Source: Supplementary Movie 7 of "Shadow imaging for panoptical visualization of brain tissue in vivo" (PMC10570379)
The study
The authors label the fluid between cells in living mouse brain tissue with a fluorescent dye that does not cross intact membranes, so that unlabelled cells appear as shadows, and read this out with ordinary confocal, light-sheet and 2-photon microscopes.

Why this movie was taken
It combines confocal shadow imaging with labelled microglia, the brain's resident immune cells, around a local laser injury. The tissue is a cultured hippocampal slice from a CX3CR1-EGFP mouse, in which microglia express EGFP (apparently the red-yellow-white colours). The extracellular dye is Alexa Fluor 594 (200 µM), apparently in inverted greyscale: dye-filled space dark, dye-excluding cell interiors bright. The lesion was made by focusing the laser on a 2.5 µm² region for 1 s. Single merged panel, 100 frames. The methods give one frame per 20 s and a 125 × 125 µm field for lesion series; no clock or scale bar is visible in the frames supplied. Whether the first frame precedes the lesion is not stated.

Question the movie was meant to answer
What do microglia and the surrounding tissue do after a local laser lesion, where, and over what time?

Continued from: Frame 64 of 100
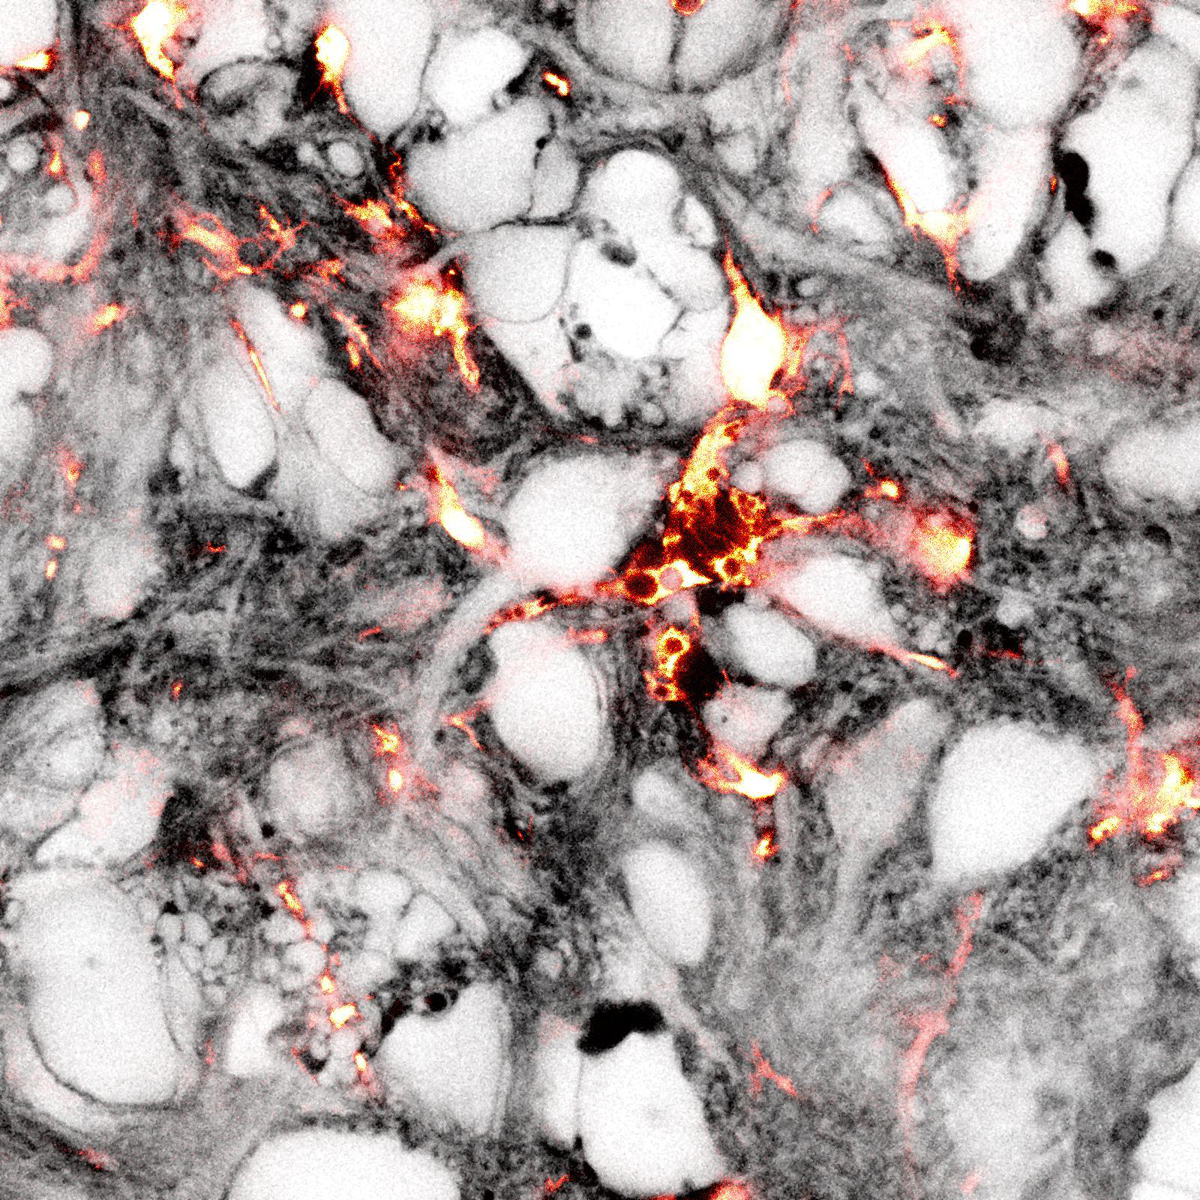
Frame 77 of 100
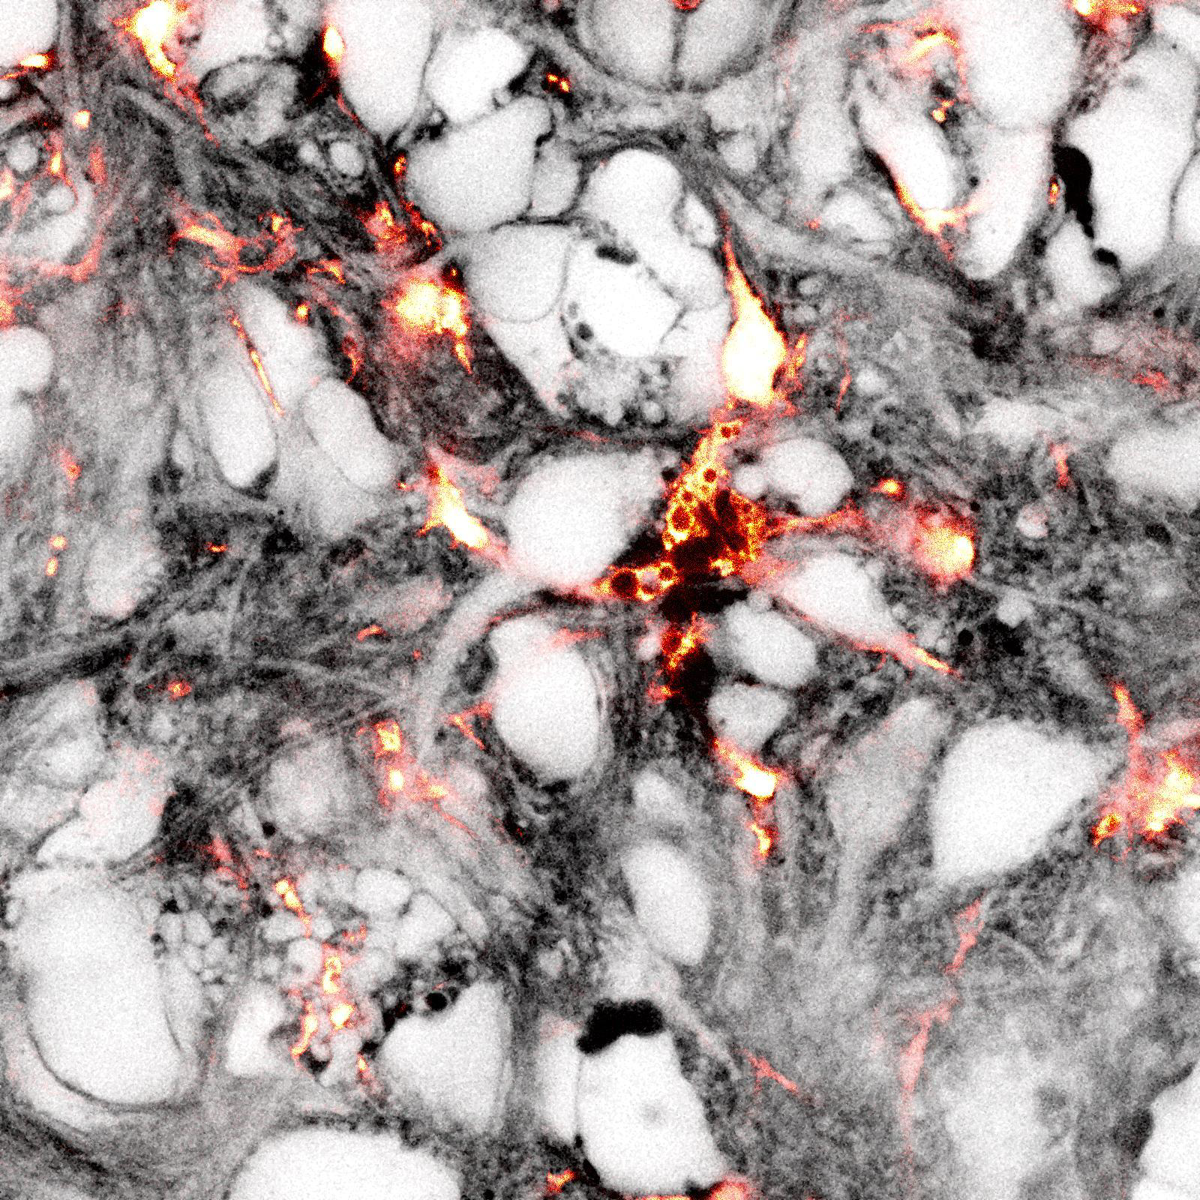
Microglia withdraw from the lesion's edges while keeping a vacuolated core over it, and another small body beside them appears to fail. In the first interval, a pale profile just beneath the froth turns dye-dark while its surroundings hold still. By the next frame it is a round space of about 3 µm with a partial EGFP rim, as if a fragment had let dye in and was being wrapped; it later runs into the dye-rich fluid that separates the froth from the lower mass. That mass loses about 40% of its EGFP area but keeps one rimmed compartment about 2 µm across. The arm running left over the oval neuron fades steadily until about 10 µm is gone, which looks like retraction. The microglia below shows a process reaching up to the lower mass, then loses most of it. Its arrival coincides with a small focus step, so it may have entered the plane, but its gradual loss looks real.

The large compartment has now lasted about 14 min since frame 34 at 20 s per frame, far longer than a gap between moving arms would probably survive. It shifts about 2 µm left, and a dye-excluding body beside it, probably the earlier one, shifts similarly. That favours a fragment held by the same microglia over a passing neurite, though engulfment is unproven. New round spaces form in the froth and its stalk. Large bordering neurons still exclude dye, despite the thinner cover.

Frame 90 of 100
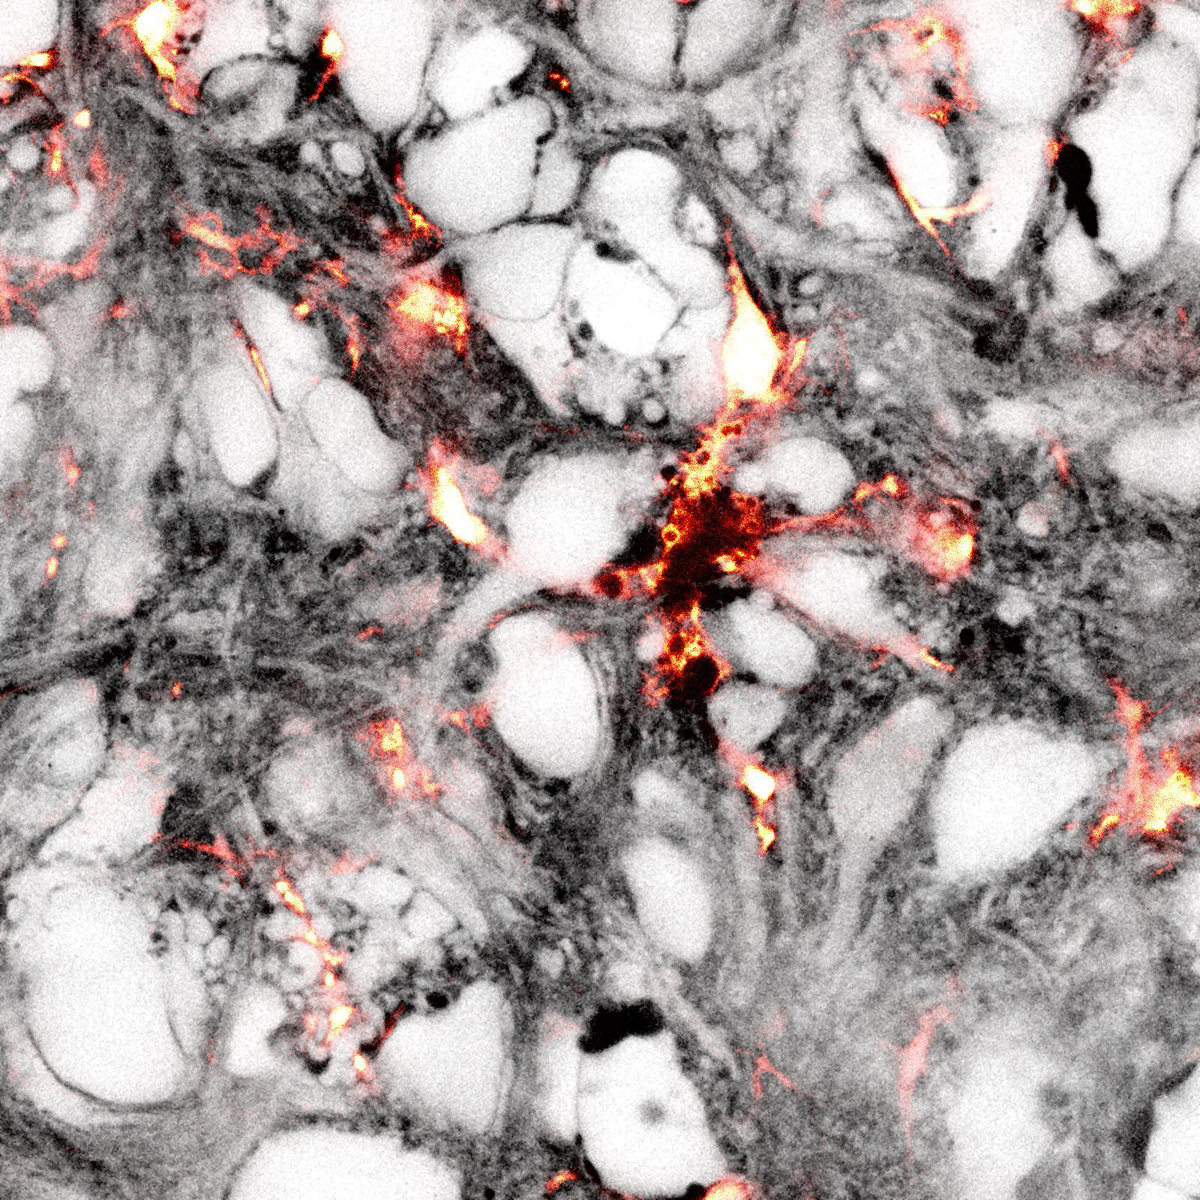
Microglia reverse their withdrawal below the lesion and appear to capture a large volume of dye-rich fluid. The lower mass regrows over 13 intervals (about 4 min 20 s at 20 s per frame), regaining most of the EGFP area it had lost. The open extracellular pocket beside it first rounds up, then gains an EGFP border around most of its edge, ending as a compartment about 4 µm across. That sequence supports membrane sheets trapping fluid, as in macropinocytosis or a phagocytic cup, though closure is not proven.

Meanwhile, the central froth loses walls and becomes a dim, dye-rich interior, probably through vacuole fusion or parting sheets, and the dye-filled gap between it and the neighbouring large neuron widens. The long-lived lower-left compartment dims and its rim fades late. The dye-excluding body beside it stays in its EGFP setting but turns from pale to grey. A held fragment slowly admitting dye or being broken down would look like this, as would one drifting partly out of plane, so engulfment is likelier but unproven.

A thin process beneath the neuronal cluster brightens and swells, then fades, again suggesting tentative probing. Large bordering neurons still exclude dye.

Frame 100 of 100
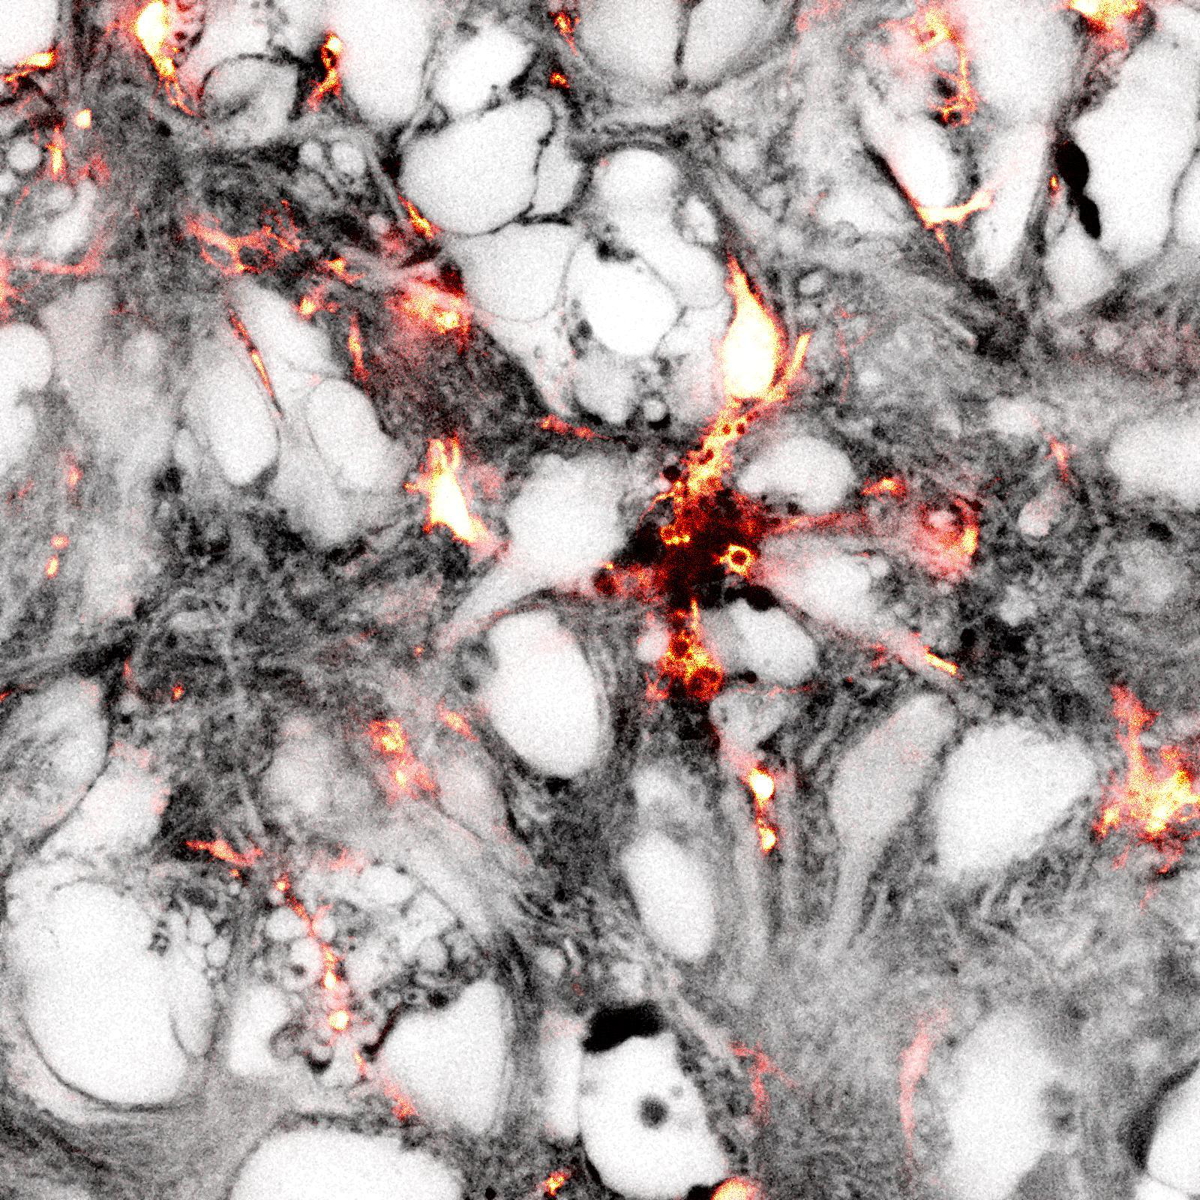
Microglia at the lesion now finish wrapping the pocket in the lower mass, which strengthens the fluid-capture reading. Over ten intervals, about 3 min 20 s at 20 s per frame, its open side gains a continuous EGFP rim by midway. The compartment then shrinks from about 4 to nearer 3 µm as EGFP signal spreads over it. A closed macropinosome losing water would do this, but so would a pocket slipping partly out of plane.

Cells beside the lesion are still failing. A dye-excluding bleb about 2 µm across, attached to the small cell below, fills with dye within one interval (frames 94 to 95) and leaves a dark space in its place. The cell next to it keeps excluding dye, so the bleb or a severed neurite probably ruptured on its own. No EGFP wraps it in the remaining five intervals.

A smaller, thick-rimmed ring forms on the right of the dim froth, while small dye-dark spaces lie along the stalk, probably vacuoles. That soma also extends a side arm away from the injury. The large bordering neurons still exclude dye. After about 33 min, microglia still hold a local, changing cover, but EGFP over the lesion is down to about half its greatest area, partly perhaps through bleaching or focus drift, and debris uptake remains unproven.

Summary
Microglia act here as a local repair force: they detect injury, send arms to it and rework their membranes there while their somata largely stay put. The lesion patch first appears at frame 2, in neuropil that was intact at frame 1. At 20 s per frame, arms converge by frame 6 (under 2 min), enclose most of the dye-filled lesion by frame 10 (3 min) and cover it more fully by frame 16 (5 min). The upper front advances at about 4–5 µm per minute, probably through actin-driven extension toward ATP/ADP.

From frame 26 (about 8 min) the cover becomes a froth of EGFP-rimmed, dye-filled spaces, probably vacuoles holding extracellular fluid or leaky fragments. One persists from frame 34 to at least 90 (about 18 min 40 s). The lower mass retracts by frame 77 (25 min), regrows by frame 90 (30 min) and wraps a fluid pocket by frame 100 (33 min). Small dye-excluding bodies beside the lesion fill with dye or vanish abruptly at frames 45, 47, 65 and 95, so damage continues locally for half an hour. Large bordering neurons keep excluding dye, although focus shifts at frames 2, 14–16 and 51 blur some shape changes.

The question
The movie answers partly. It is clear on where and when microglia respond: frames 1, 6, 10 and 16 show convergence, contact and covering within about 5 min, mainly by cells with somata about 20–25 µm away. Frames 40, 64 and 100 show continued remodelling. A cover is still present after 33 min, but its EGFP area over the lesion is about half the frame 20 peak; bleaching or drift may contribute. Tissue damage looks focal but not instantaneous: dye fills the lesion and then small bodies next to it, while large neighbours exclude it. The movie does not show the laser firing, nor whether microglia seal the wound, engulf debris or protect neurons. One optical plane and no matched uninjured control limit those claims.

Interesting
1. Small bodies beside the lesion lose dye exclusion in single steps, complete within about 20 s and without a focus shift (frames 44–45, 46–47, 64–65, 94–95), and microglia cup some of them soon after. These may be blebs or severed neurites rupturing late, and some "vacuoles" may be wrapped fragments, like the grey body replaced by a rimmed ring at frame 34. The steps are clear; rupture is moderately sure, uptake unsure. Test with z-stacks, a neuronal membrane label, an endosome marker, dye washout and macropinocytosis inhibitors.

2. Microglia respond unequally. The upper cell commits a thick stalk and the right cell a thin arm, while the upper-left cell sends only a thin arm that probes near the lesion at frames 40–49. That arm's disappearance at frame 51 coincides with a focus shift, so withdrawal is not shown. A cell at the far right stays turned elsewhere. Distance, prior commitments or receptor level could decide. Moderately sure, given focus changes. Test with volumetric tracking, repeated lesions and P2Y12 block.

3. Dye-filled pockets also widen about 50 µm from the lesion, beside a large cell near the lower edge and between cells at the upper right, each from about 1 µm² or less to about 20 µm² by frame 55, then level off. Cells may be shrinking or detaching, from slice stress or imaging. Similar pockets are not evident in an unlesioned slice of the same study over about 8 min (Movie 4), but that is shorter and a different slice. The widening is clear, its cause unknown. Test with unlesioned, equally imaged slices and a viability dye.

